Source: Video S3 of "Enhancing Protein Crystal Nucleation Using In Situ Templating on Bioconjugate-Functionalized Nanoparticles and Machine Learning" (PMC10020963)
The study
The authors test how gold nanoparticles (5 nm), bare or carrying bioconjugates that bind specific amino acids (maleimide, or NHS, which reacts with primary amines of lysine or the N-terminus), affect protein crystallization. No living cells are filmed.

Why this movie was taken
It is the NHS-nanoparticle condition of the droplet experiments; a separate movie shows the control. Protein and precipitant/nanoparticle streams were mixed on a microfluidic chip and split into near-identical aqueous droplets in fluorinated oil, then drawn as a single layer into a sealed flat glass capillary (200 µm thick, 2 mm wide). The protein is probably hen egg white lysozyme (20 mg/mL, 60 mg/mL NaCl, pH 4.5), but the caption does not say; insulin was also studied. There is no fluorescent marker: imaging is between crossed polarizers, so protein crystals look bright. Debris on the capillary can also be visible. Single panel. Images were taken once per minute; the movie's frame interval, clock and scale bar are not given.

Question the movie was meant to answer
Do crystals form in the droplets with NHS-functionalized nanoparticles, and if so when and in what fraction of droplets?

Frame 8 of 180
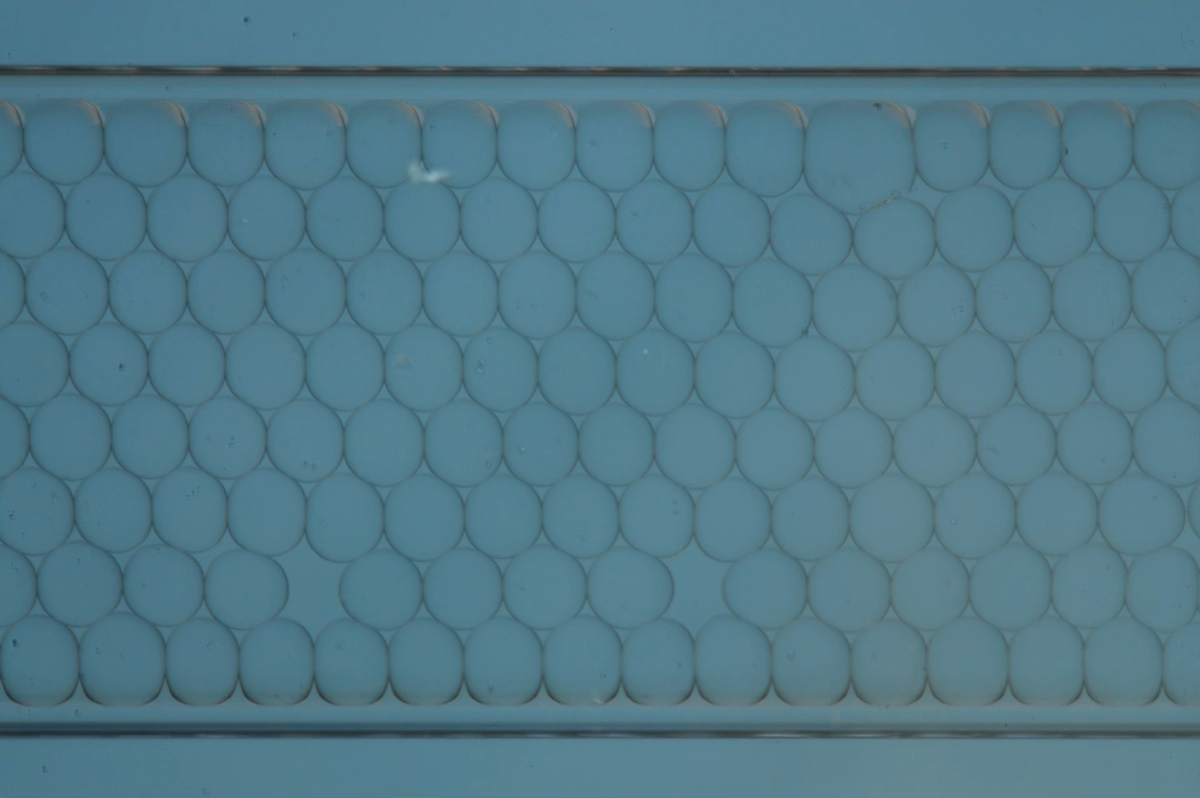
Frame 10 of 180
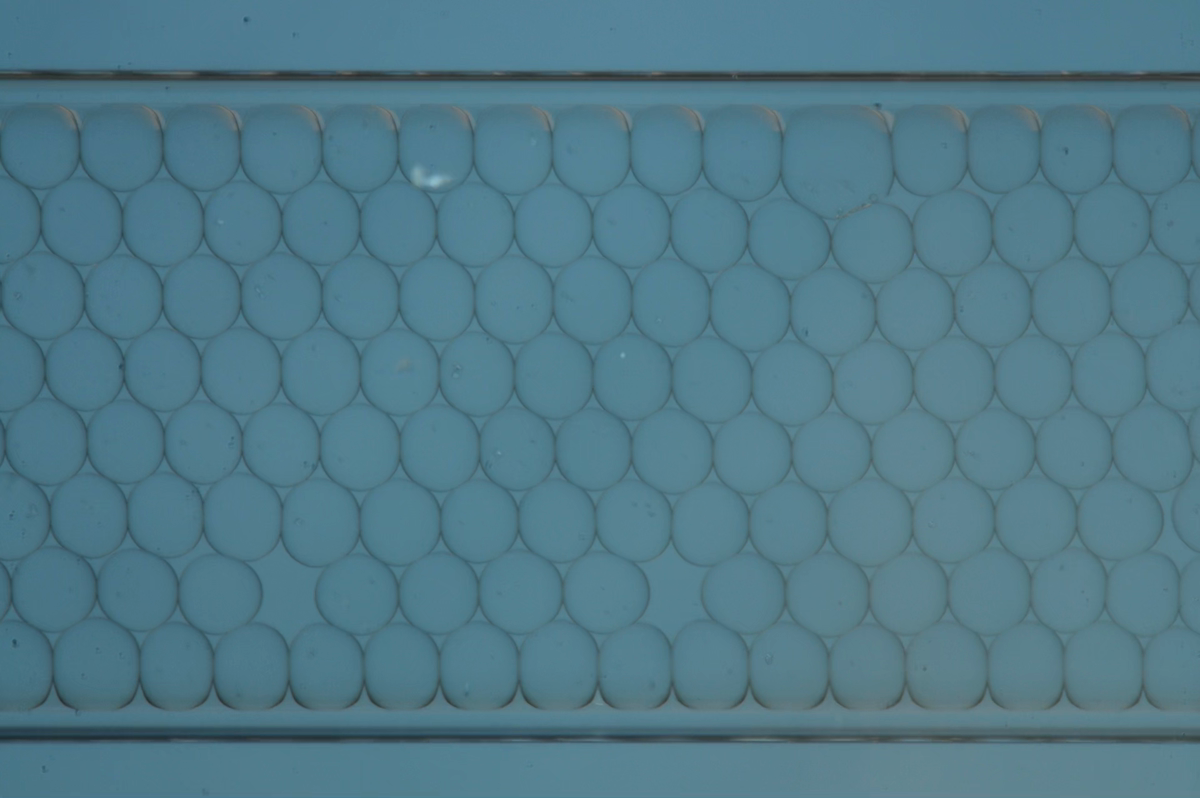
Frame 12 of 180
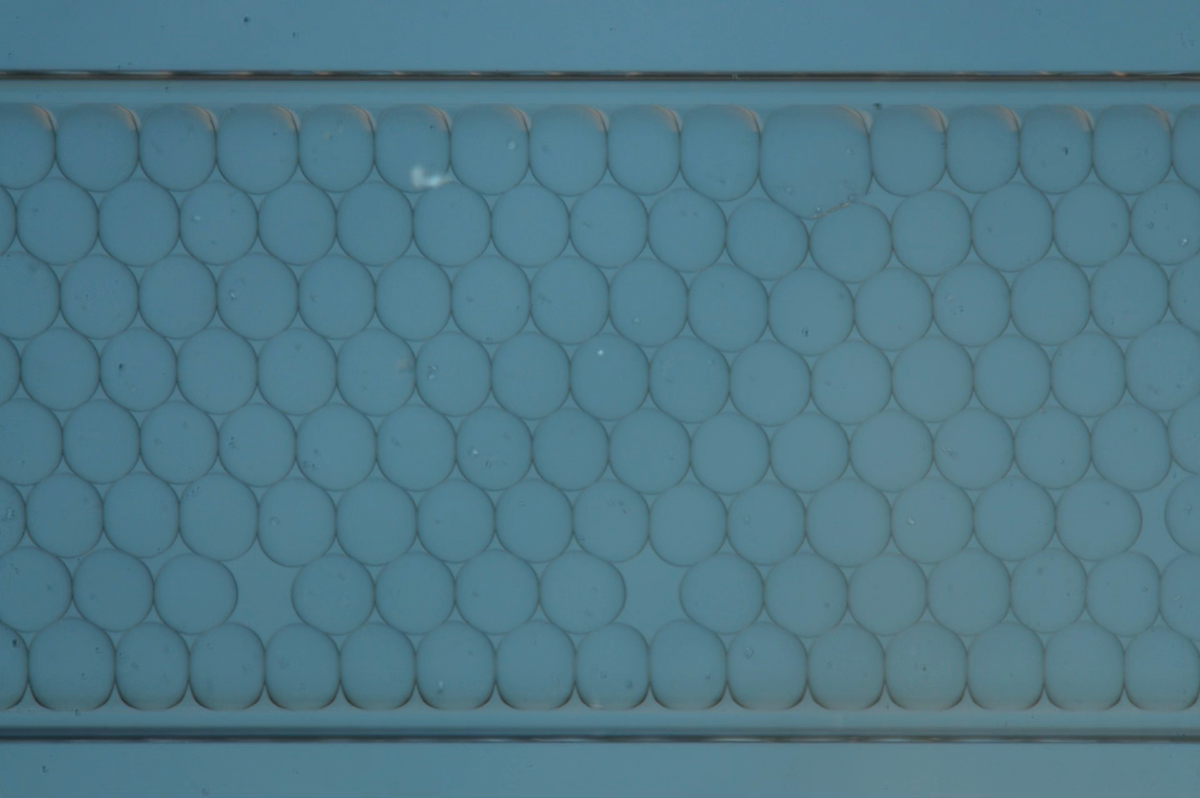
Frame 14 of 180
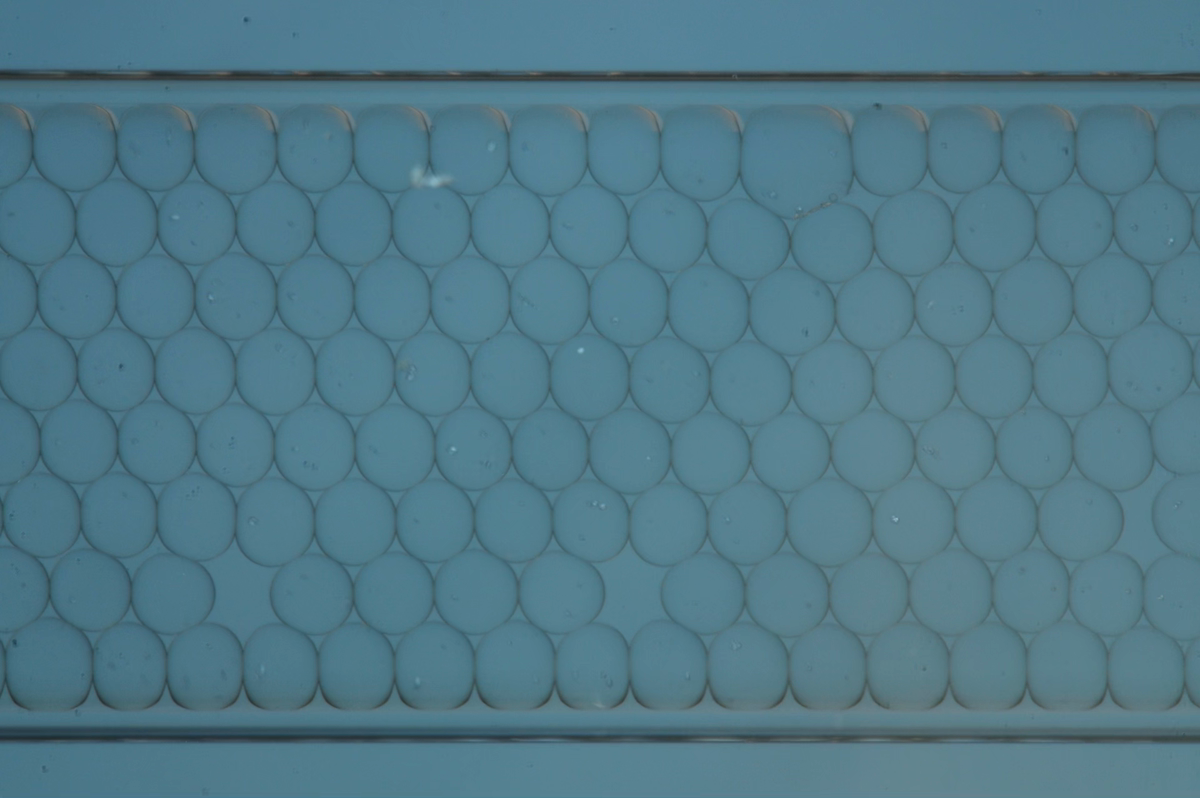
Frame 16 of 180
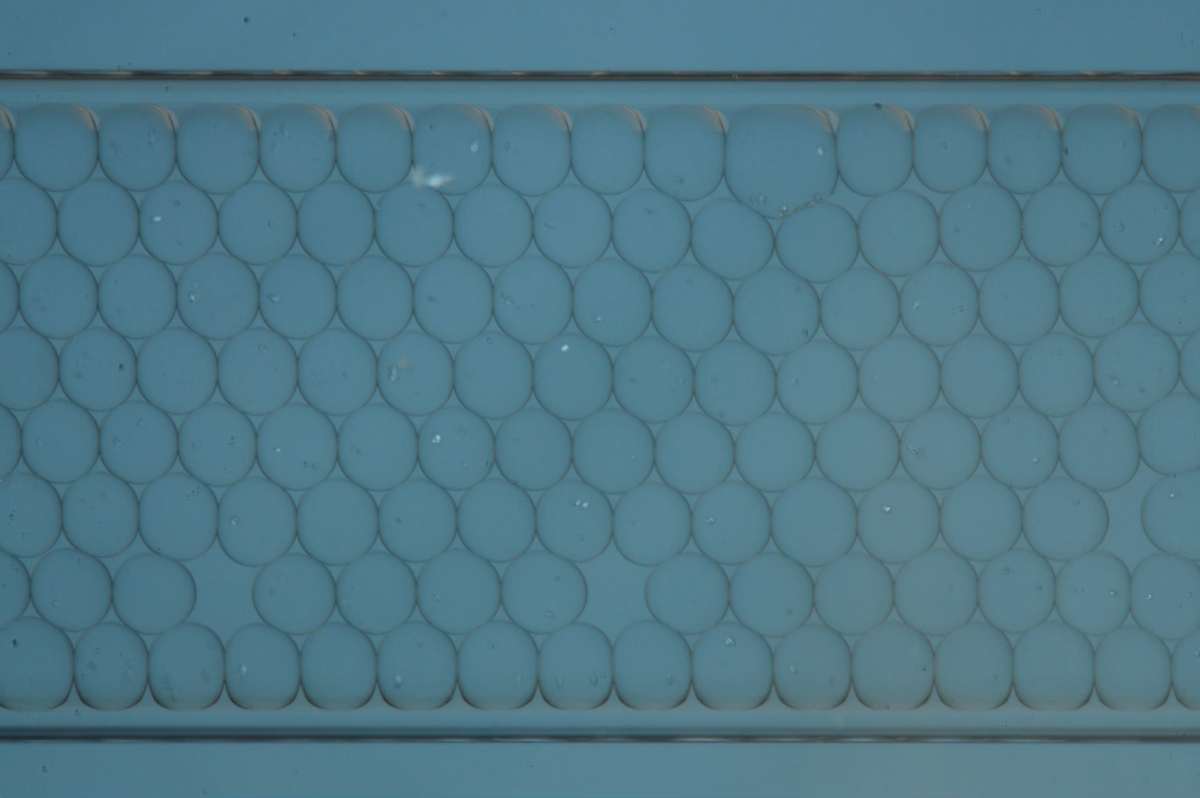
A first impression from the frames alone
The occupancy counts nearly fit one nucleation rate, so most of the late tail may be ordinary chance. From the counts in the notes: the natural log of the clear fraction falls by about 0.5 between frames 8 and 17, 0.7 between 17 and 30, and 0.9 between 30 and 47. Each gives about 0.05-0.06 per frame, then the rate slows to roughly 0.03 by frame 70. Established: independent nucleation at a constant rate gives an exponential clear fraction after a lag. Inference: with roughly 110-120 droplets, that rate and a lag of a few frames predict about two clear droplets near frame 78, so three is not surprising. Only the holdouts at about 112 and 138 look like a mild excess. This would argue against strongly unequal particle doses, although dim-body detection blurs the counts.

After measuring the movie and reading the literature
Most late droplets are chance; two stragglers borderline
In one movie, first crystals appeared in 102 of 104 tracked droplets at times that one steady random rate describes well; two droplets stayed clear longer than that rate comfortably predicts, and eye counts of crystals suggest that the one-rate picture is incomplete.

Three tests that would settle this could not be run: a second NHS recording, a second scorer, and a measure of nanoparticles per droplet. A fitted growth-to-detection delay was not run. What follows concerns 104 droplets in one movie.

Crystals nucleate by chance, so identical droplets crystallize at different times. With one constant rate the clear share falls exponentially after a lag. The first reader proposed that this explains most late droplets here.

I tracked the droplets and scored first visible bodies in shuffled order. The counts hold: half were positive by about frame 13, 4 were clear at 48 and 3 at 60. The last three turned positive at 70-80, about 100-108 and 132-140. One rate, 0.066 per frame after a three-frame lag, suits 102 of 104: with data cut at frame 60, or without the two latest droplets, no richer model is better.

The two stragglers are borderline. Two past frame 100 has p = 0.012 and a second rate p = 0.027, but this was noticed before it was tested, three past 70 gives p = 0.12, and four of five machine thresholds are not significant. Droplet size, position and neighbours do not predict lateness.

Crystal number gives a mixed answer. Machine counts are not over-dispersed (variance/mean 0.5-0.7), against strongly unequal doses, though merging or depletion could hide it. By blind eye counts, 22 late droplets had 3.1 bodies about 12 frames after the first detection and 24 early ones 1.7; late droplets gained 46 extra bodies against 24 expected. The machine count showed no such difference. Bursts, a rising rate and late detection of dim bodies remain open; no cause was tested.

In the control movie the rate climbed from about 0.001 to 0.05 per frame (55 droplets, machine scoring), so a flat rate is not general to the assay.

The paper assumes one rate, fits between 75% and 10% clear, and drops the tail. Its Figure 3c appears to show this movie. At its '1h' panel, matched to about frame 27, I had scored a visible body by frame 28 in 18 of 32 mapped droplets labelled clear, and oil gaps are coloured as clear drops. One label, near k101, goes against my scoring.

Depletion by a first crystal (PMC4174877) and curved survival from unequal particles (PMC7402410) are known. The finding is sound but ordinary: mostly chance, with a marginal excess of two droplets.

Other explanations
1. Strongly unequal particle dose. For: two-rate p 0.027; gamma shape 4.4 implies a rate CV near 0.5. Against: the signal rests on 2 of 104 droplets and vanishes without them; counts not over-dispersed; late droplets showed more bodies by eye, not fewer. Under-dispersion is weak evidence because merging and depletion also cause it. Likelihood 0.1.
2. Detection delay makes the whole tail. For: dim bodies were seen roughly 40 frames before the machine onset in k57 and k59. Against: k101 and k22 looked blank to about 100 and 132. Likelihood as the full cause 0.1.
3. Position, size or production order. Against: no correlation or clustering. Likelihood 0.05.
4. Chance for all 104, stragglers included. For: p 0.12 past 70, and 4 of 5 machine thresholds not significant. Against: p 0.012 past 100. Likelihood 0.15.
Contributor, not exclusive: linked or secondary nucleation within a droplet, 0.25. For: eye counts. Against: machine count, and delayed detection would look the same.

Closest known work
Nearest opened: PMC4174877 (passages), protein crystals in nanolitre emulsion drops, where the first crystal lowers supersaturation and nucleation within the drop stops being a simple Poisson process. Same: one-rate first nucleation, and a reason for under-dispersed counts. Differs: one crystal per drop was engineered; no functionalized gold particles; no test of late droplets in the passages read.
PMC7402410 (passages): unequal particle surface bends the log survival curve of freezing droplets. Same logic; differs in material (ice, illite) and in needing a spread of orders of magnitude.
PMC10020963 (source): one rate assumed, tail not tested.
PMC9164231: not opened, listing only.
A recalled lysozyme emulsion study with more than one rate was not found in the searches, so it is a lead, not a test.
What is left as new: only a droplet-by-droplet test of this recording's tail (102 of 104 fit one rate) and the caution that published labels miss dim crystals.

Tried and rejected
First stage-shift and dirt mask failed; the restricted version still gave unreliable horizontal shifts, so dust may affect the earliest scores. Fixed-contrast machine onset was rejected as the main score because it lags dim bodies and kept as a sensitivity test. Machine blob growth after onset showed no early/late difference, contrary to the eye counts; unresolved. Late droplets were scored on a coarser grid with a longer counting window; the expected number used the longest window. Radius, position and clustering gave nothing. Control: machine onset only, 55 of 90 droplets with a clean baseline, so it is not matched to the eye scoring; at threshold 5 no control droplet was later than frame 280, and at threshold 8 one never crossed. One scorer, no rescoring.

